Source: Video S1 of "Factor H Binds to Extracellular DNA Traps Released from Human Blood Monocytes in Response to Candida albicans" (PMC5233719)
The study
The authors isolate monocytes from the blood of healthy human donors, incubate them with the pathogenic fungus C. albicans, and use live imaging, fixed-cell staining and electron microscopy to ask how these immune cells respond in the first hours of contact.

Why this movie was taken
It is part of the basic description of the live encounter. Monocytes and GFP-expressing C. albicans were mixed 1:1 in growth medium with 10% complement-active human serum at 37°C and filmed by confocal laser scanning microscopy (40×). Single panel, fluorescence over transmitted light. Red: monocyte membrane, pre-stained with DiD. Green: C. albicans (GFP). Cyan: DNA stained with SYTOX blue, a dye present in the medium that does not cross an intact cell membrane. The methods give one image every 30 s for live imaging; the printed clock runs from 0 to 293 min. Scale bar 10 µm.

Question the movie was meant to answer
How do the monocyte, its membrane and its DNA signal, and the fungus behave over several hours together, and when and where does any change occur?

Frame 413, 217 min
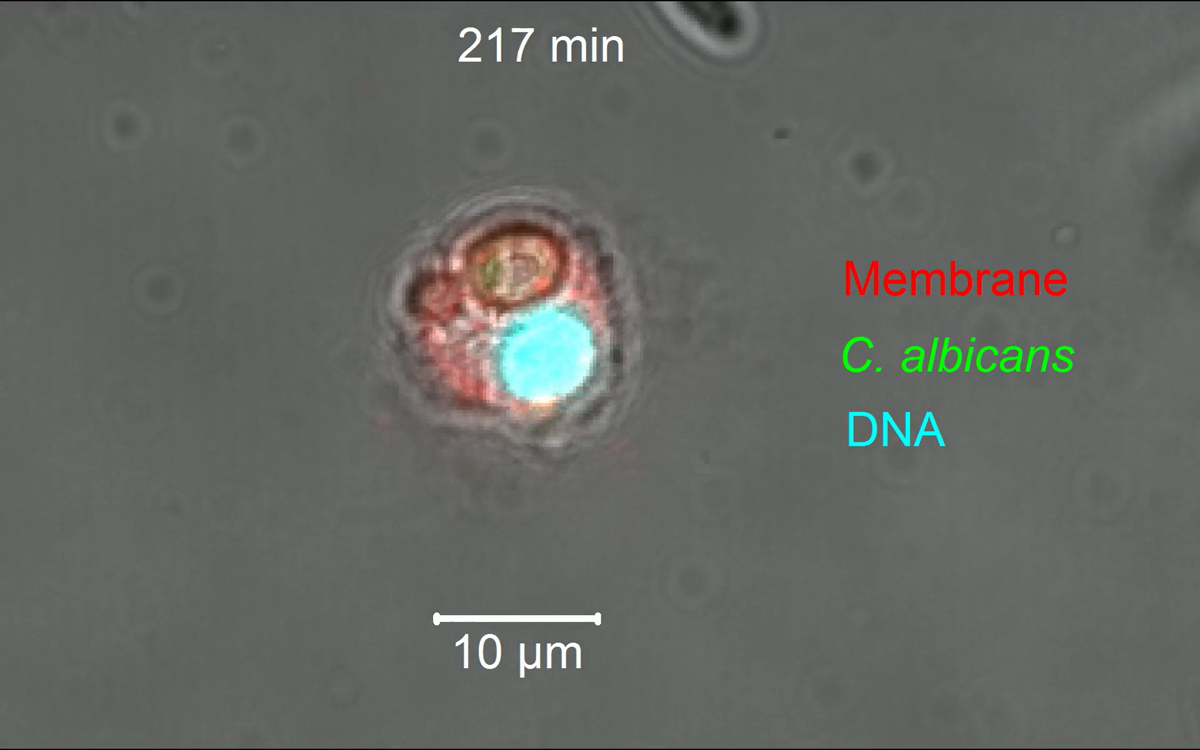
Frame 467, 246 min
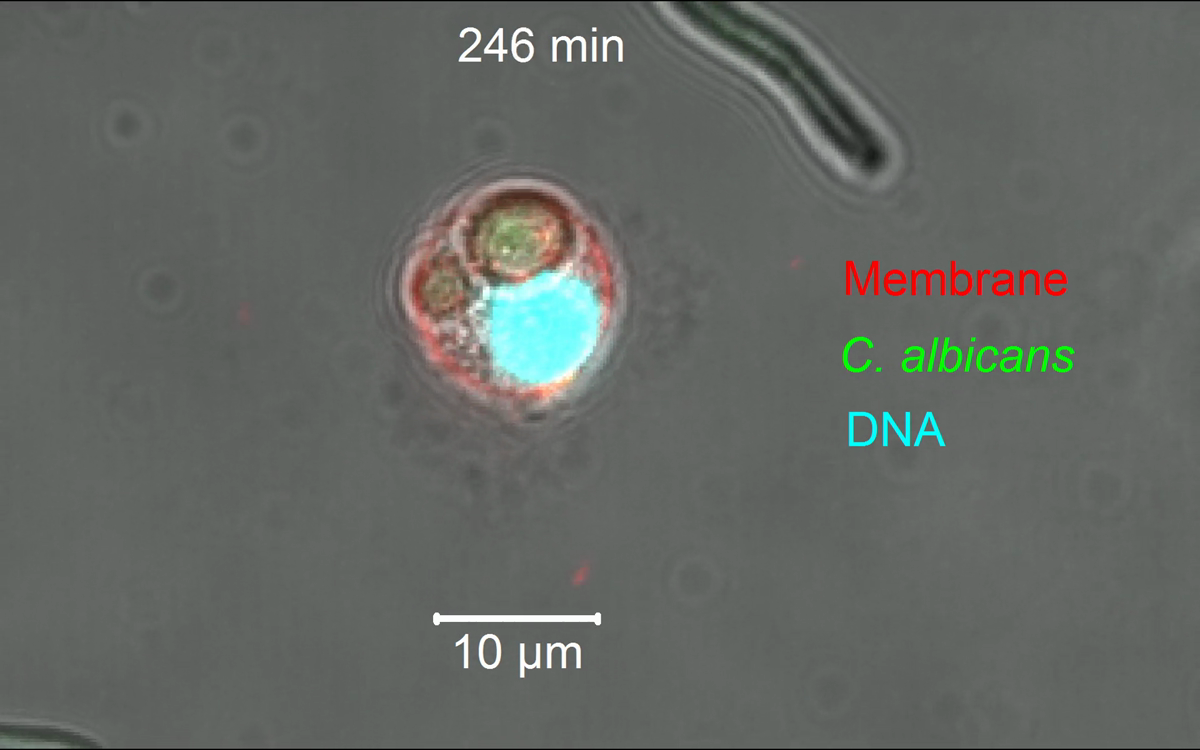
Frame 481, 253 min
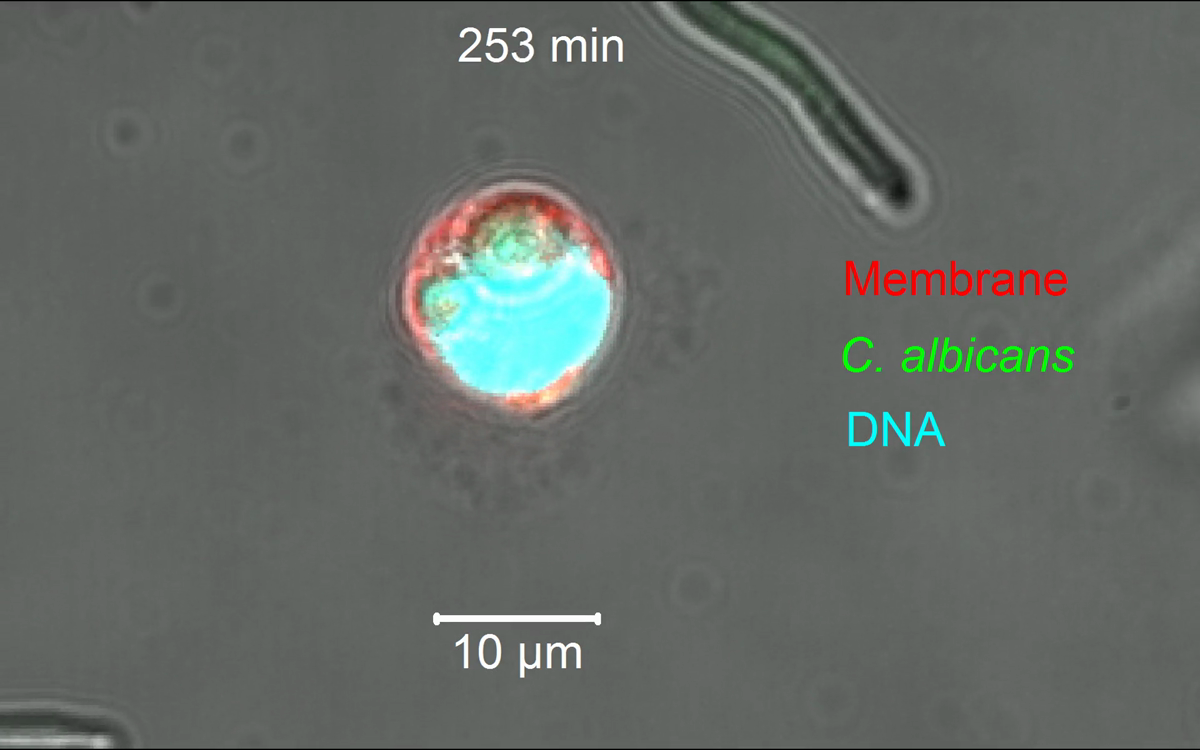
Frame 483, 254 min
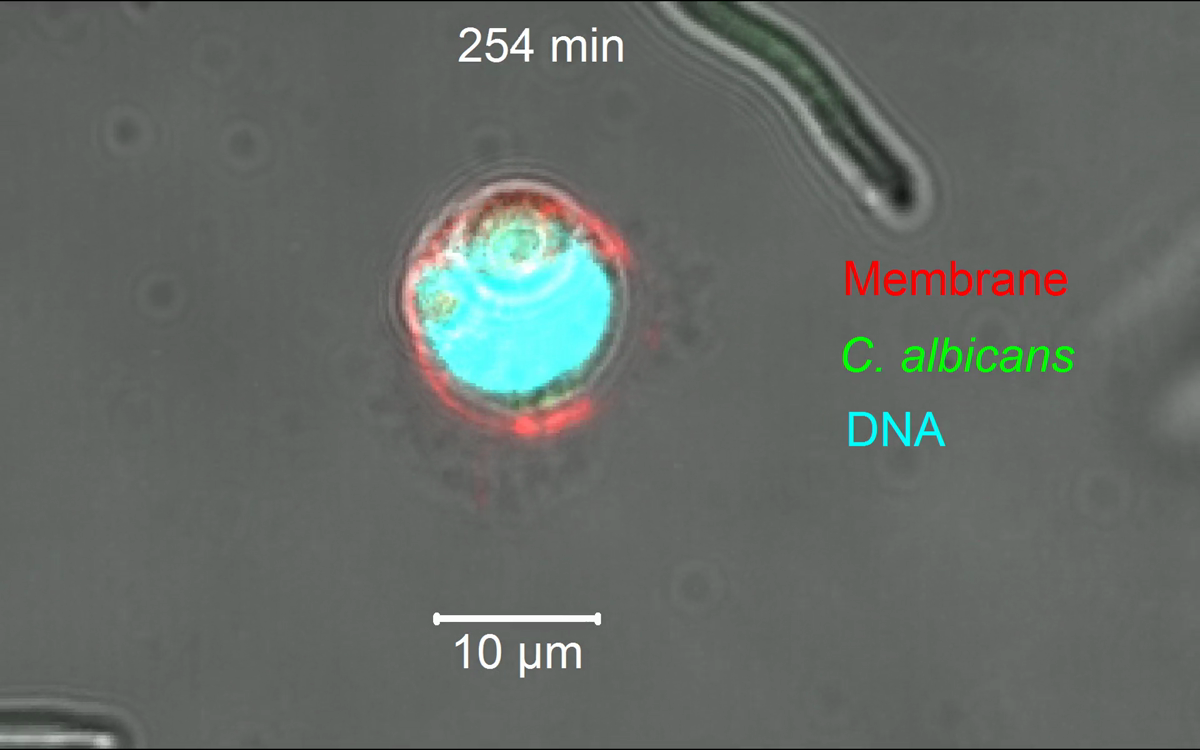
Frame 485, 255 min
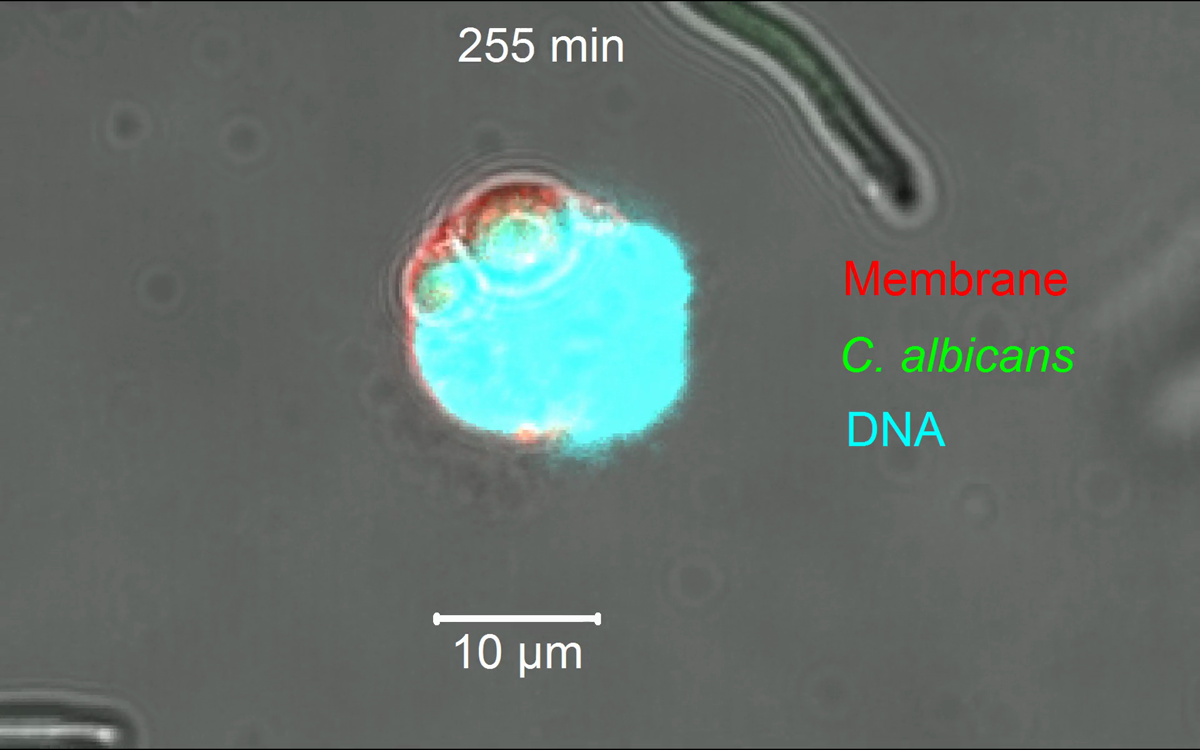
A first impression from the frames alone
The breach opens on a flank that has been DiD-poor and bulging since about 40 min earlier. From about 201-217 min the DiD rim beside the nucleus thins and DiD-poor bulges appear outside it. At 251-253 min part of this flank still shows little DiD, and the tear and DNA exit occur there. The exit site may be set by early local weakening of membrane or cortex rather than chosen at random when pressure peaks. Nuclear position on that side is a competing explanation, and one plane cannot separate them.

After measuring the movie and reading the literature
Monocyte bursts where its nucleus lies nearest
In this one monocyte the DNA burst out through the side where the nucleus lay closest to the cell edge; that side had lost membrane dye and carried a passing bulge some 40 minutes earlier, but by the burst it was no poorer in dye than a stretch that held.

Tests that could not be run come first: there is one cell, one rupture and one plane, no cortex marker and no other movie. Whether anything here sets the burst site is therefore untested.

What is seen. The monocyte opens on its right flank at 254-255 min. Frame 483 catches the membrane torn, with almost no DiD at 350-50 degrees, while the DNA image is still unburst.

The bulge is real but passing. A dye-poor fringe at lower right reached 50 pixels (3 µm) by 217 min, wider than elsewhere, although fringes of 18-33 pixels also lay on the other sides at 192-209 min. By 242-253 min it matched the rest.

The thinning is real too. Red-only signal just outside the nucleus fell from 136 to 74 between about 184 and 217 min and stayed near 73-80. I first blamed cyan hiding red in the overlay. Cyan does hide red at the rim, but adding synthetic cyan to an earlier frame removed too little dye to explain the fall, so that reading is withdrawn. Whether the low level persisted is not settled: ray maxima in the overlay suggest recovery at 226-242 min, the aligned profile does not.

The early-weakness idea needs the exit flank to be special when it breaks. Subtracting frame 483 from 482 gives the dye on the vacated rim: 62-124 levels along the exit, against 46-70 on the lower-left rim, which also touched chromatin and held. The central flank is dimmer than the fungal-side rim, so it is reduced, but not the poorest stretch. DiD in any case reports lipid dye, not strength.

A simpler reading is position. The nucleus sat at 36-52 degrees for an hour, and its close-approach directions at 234, 242 and 247 min lie inside the later tear in 7 of 7, 8 of 9 and 10 of 10. Against this, the tear centre is 25-30 degrees off the nuclear centroid, no direction was that close at sampled frames 382-429, and by the end chromatin touched 170 degrees of margin, so chance overlap is easy.

Neubert 2018, opened, reports in 17 neutrophils that rupture favours the side nearest the nucleus and the side that retracted most. This cell fits both. What is left as new is one monocyte with yeast inside and a prior fall in rim dye. The source paper shows this cell in Fig. 1E without analysing the site; Figs 2-6 and S1-S3 add nothing on it.

Verdict: exit site, transient bulge and some thinning confirmed; early weakening as the cause not supported.

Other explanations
1. Early local weakening of membrane or cortex (first reader), about 20%. For: real red-only rim loss (136 to 74) and the widest fringe on this side some 40 min earlier; central flank dimmer than the fungal-side rim at rupture. Against: flank dye just before the tear is not below that of unbreached 110-150 deg; fringe gone beforehand. DiD reports lipid dye, not strength.
2. Random tear within the chromatin-contact arc, about 20%. The tear takes roughly 70 of 170 deg in contact. Cannot be excluded with one event.
3. Side of greatest edge retraction, as in neutrophils; may act together with the best reading. For: lower-right fringe 50 to 17 px, left 29 to 14, top 31 to 21. Against: texture threshold, focus-dependent.
4. Overlay masking as the main cause of the thinning: I held this first and reject it after the synthetic test; it only deepens the white look of the rim.
5. Focus change or rim tilting out of plane as the cause of the dye fall: not excluded with one plane; simple bleaching would not single out one side.

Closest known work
PMC6138659 (Neubert 2018, Nat Commun; opened), 'Predetermination of the membrane rupture point': in PMA-treated neutrophils, rupture is usually near where the nucleus lies close to the membrane, and on the side that retracted most before rounding (n = 17). Same: eccentric nucleus, rounding, rupture on that side. Left as new: a monocyte with engulfed Candida (1 cell), and a fall in rim dye beforehand, which the passages read do not describe.
PMC5233719 (source; opened): rupture reported, site not analysed.
PMC7132277 (Thiam 2020): tried, not available; known only from a citation seen in search.

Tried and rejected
My first submission called the thinning mainly a cyan-overlay artefact; the synthetic masking tests went against that and it is withdrawn. The a check transplant itself was weak (cyan estimated as blue minus red loses the overlap), so it was redone in a check with a blurred disc. The coarse red-only margin ranking is rejected as evidence of no loss, because its band includes nuclear edge and transmitted light. First fringe widths beside the nucleus (up to 136 px) were a segmentation failure, redone in a check. First margin script crashed. No repeated frames. Frame 483's dark gap is not intact membrane lifting off: its channels show two moments, consistent with sequential scanning, which the Methods passage does not state.

